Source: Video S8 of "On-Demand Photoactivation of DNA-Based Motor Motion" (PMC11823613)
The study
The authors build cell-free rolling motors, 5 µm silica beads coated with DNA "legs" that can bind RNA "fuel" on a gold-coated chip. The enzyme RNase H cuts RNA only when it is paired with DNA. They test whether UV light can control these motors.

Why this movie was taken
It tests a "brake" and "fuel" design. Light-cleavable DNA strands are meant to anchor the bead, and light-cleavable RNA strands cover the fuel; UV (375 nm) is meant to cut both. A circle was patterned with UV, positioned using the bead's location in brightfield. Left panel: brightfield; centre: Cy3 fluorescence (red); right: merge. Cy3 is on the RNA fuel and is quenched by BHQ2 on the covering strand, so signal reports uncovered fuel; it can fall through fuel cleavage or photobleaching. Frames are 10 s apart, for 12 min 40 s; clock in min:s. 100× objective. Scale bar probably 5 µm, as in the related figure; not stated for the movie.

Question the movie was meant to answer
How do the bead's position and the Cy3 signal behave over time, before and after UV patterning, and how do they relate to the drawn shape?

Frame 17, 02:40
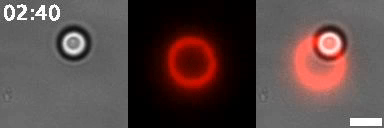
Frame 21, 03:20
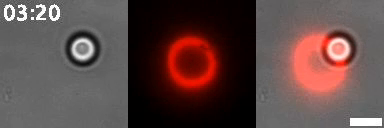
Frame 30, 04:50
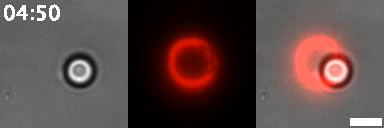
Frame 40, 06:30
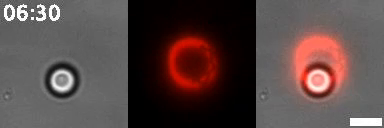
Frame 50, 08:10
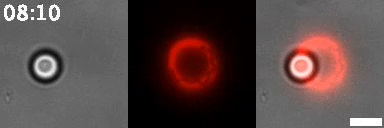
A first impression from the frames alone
One bead makes a full one-way lap of a closed fuel ring and never crosses the centre. Frames: after the ring appears at 02:30, the bead shifts at 02:40, then circles in one sense and passes its starting angle at about 11:30. It makes no sustained reversal on the way and never takes the shorter route across the dim interior. Known: burnt-bridge rolling motors keep heading only while fuel behind them is spent, and usually wander on uniform fuel. Inference: a closed strip of uncovered fuel is enough to turn self-avoiding motion into a guided orbit. The direction was probably set by the first local cleavage. The movie shows only one bead, and brake and cover were presumably cut together, so it does not show which lock mattered.

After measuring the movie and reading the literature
Rolling bead makes one lap of fuel ring
After UV light uncovers a ring of RNA fuel, one anchored bead starts rolling and makes a single clockwise lap in about nine minutes, spending fuel as it passes, then turns back shortly after meeting its own used track, and the paper already draws this lap in its Figure 5f.

The observation is correct for the one bead filmed. Before UV it sits still to within about 0.2 px. When the fuel ring appears it shifts a few degrees one way, then circles clockwise on screen, returning to its starting angle at about 687 s. All 57 ten-second steps from frame 17 to frame 74 are forward. It stays 20.2 ± 1.7 px from the ring centre, against a ring radius of 20.6 px, and never comes nearer the centre than 2.6 µm.

The fuel signal suggests why. A Cy3 loss front lies on the bead's angle throughout. As the bead passes, local Cy3 drops to 0.68 of its earlier value, while the opposite side keeps 0.95 over the same time. Bleaching explains the general dimming, not the front. Debris moves at most about 1.6 px, so drift cannot make a lap.

The test that would settle the cause, a ring without RNase H, was not found in what I opened. The nearest comparison is uniform UV: 8 beads inside the area had MSD exponents of median 1.39 and maximum 1.60, against 1.81 for the ring bead; only 22 of 70 beads were followed to the end, so that sample is selected.

The square movie also gives a lap, but less cleanly: a start in the other direction by about 9°, steady clockwise progress, then back-and-forth motion before closure, and parking about 20° past the start. In Figure S8, 0 of 10 closed tracks shows a complete dark lap at its unstated time. Full laps are therefore shown for 2 beads, not as the rule.

The interpretation is partly right. Fresh fuel ahead and spent fuel behind is the natural reason for the one-way run. 'Orbit' says too much: the ring bead overshoots by 21°, about 0.7 µm further out, and turns back over the last three frames. Avoiding a mostly covered centre proves little. Choice of direction by the first cleavage is untested, and both beads first moved slightly the other way.

The paper already holds the finding. Figure 5f traces this bead's full lap at 690 s, and the text gives circles, squares, both senses, the burnt-bridge ratchet and U-turns. Track-guided burnt-bridge beads are also known from 'Lawnmowers' in straight channels. Only the lap time and the turn-back after closure are left out, so I score it low.

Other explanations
Flow, tilt or stage drift: about 1%. The motion runs through all directions in one lap; debris moves at most about 1.6 px.
Passive diffusion along a sticky ring: under 1%. 57 of 57 forward steps, arc exponent 1.98, fuel loss locked to passage.
Photobleaching only, for Cy3 loss: under 2%. General dimming is real (red sum 640 to 268), but the opposite side loses 5% while the bead's side loses 32%.
Light-driven pulling by the pattern (heat or optical force): about 3%. It does not explain the passage-locked front or the turn-back, but no enzyme-free ring was seen.
Built-in handedness: about 3%. 2 of 2 beads run clockwise, which is no evidence at that number; the paper says both senses occur.

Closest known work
PMC11823613 (source, opened): same bead, same lap, same mechanism. Left over as new: only a lap time and the turn-back after closure.
PMC10891099 (Lawnmower, opened at passages): protease bead, burnt-bridge motion guided along straight peptide channels, and the statement that the first cleavage and diffusion direction breaks symmetry; differs in protein chemistry, channel walls, and no closed ring in the passages read.
PMC9228586 (polyvalent burnt-bridge model, abstract only): efficiency and burn rate, no closed track in the abstract.

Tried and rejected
Regular side-to-side tacking across the strip: radial autocorrelation falls to about zero by 3 frames, no clear period. A shared clockwise preference: 2 beads only, and the paper says both senses occur. A lasting orbit: rejected by the turn-back. Drift and bleaching as causes: rejected. My first square centre was wrong (bounds caught a bright bar and the image edge); S9 angles now come from a check. In S7 my scale-bar reading was wrong (it caught beads), so its µm values are dropped; exponents and net/path do not depend on scale.

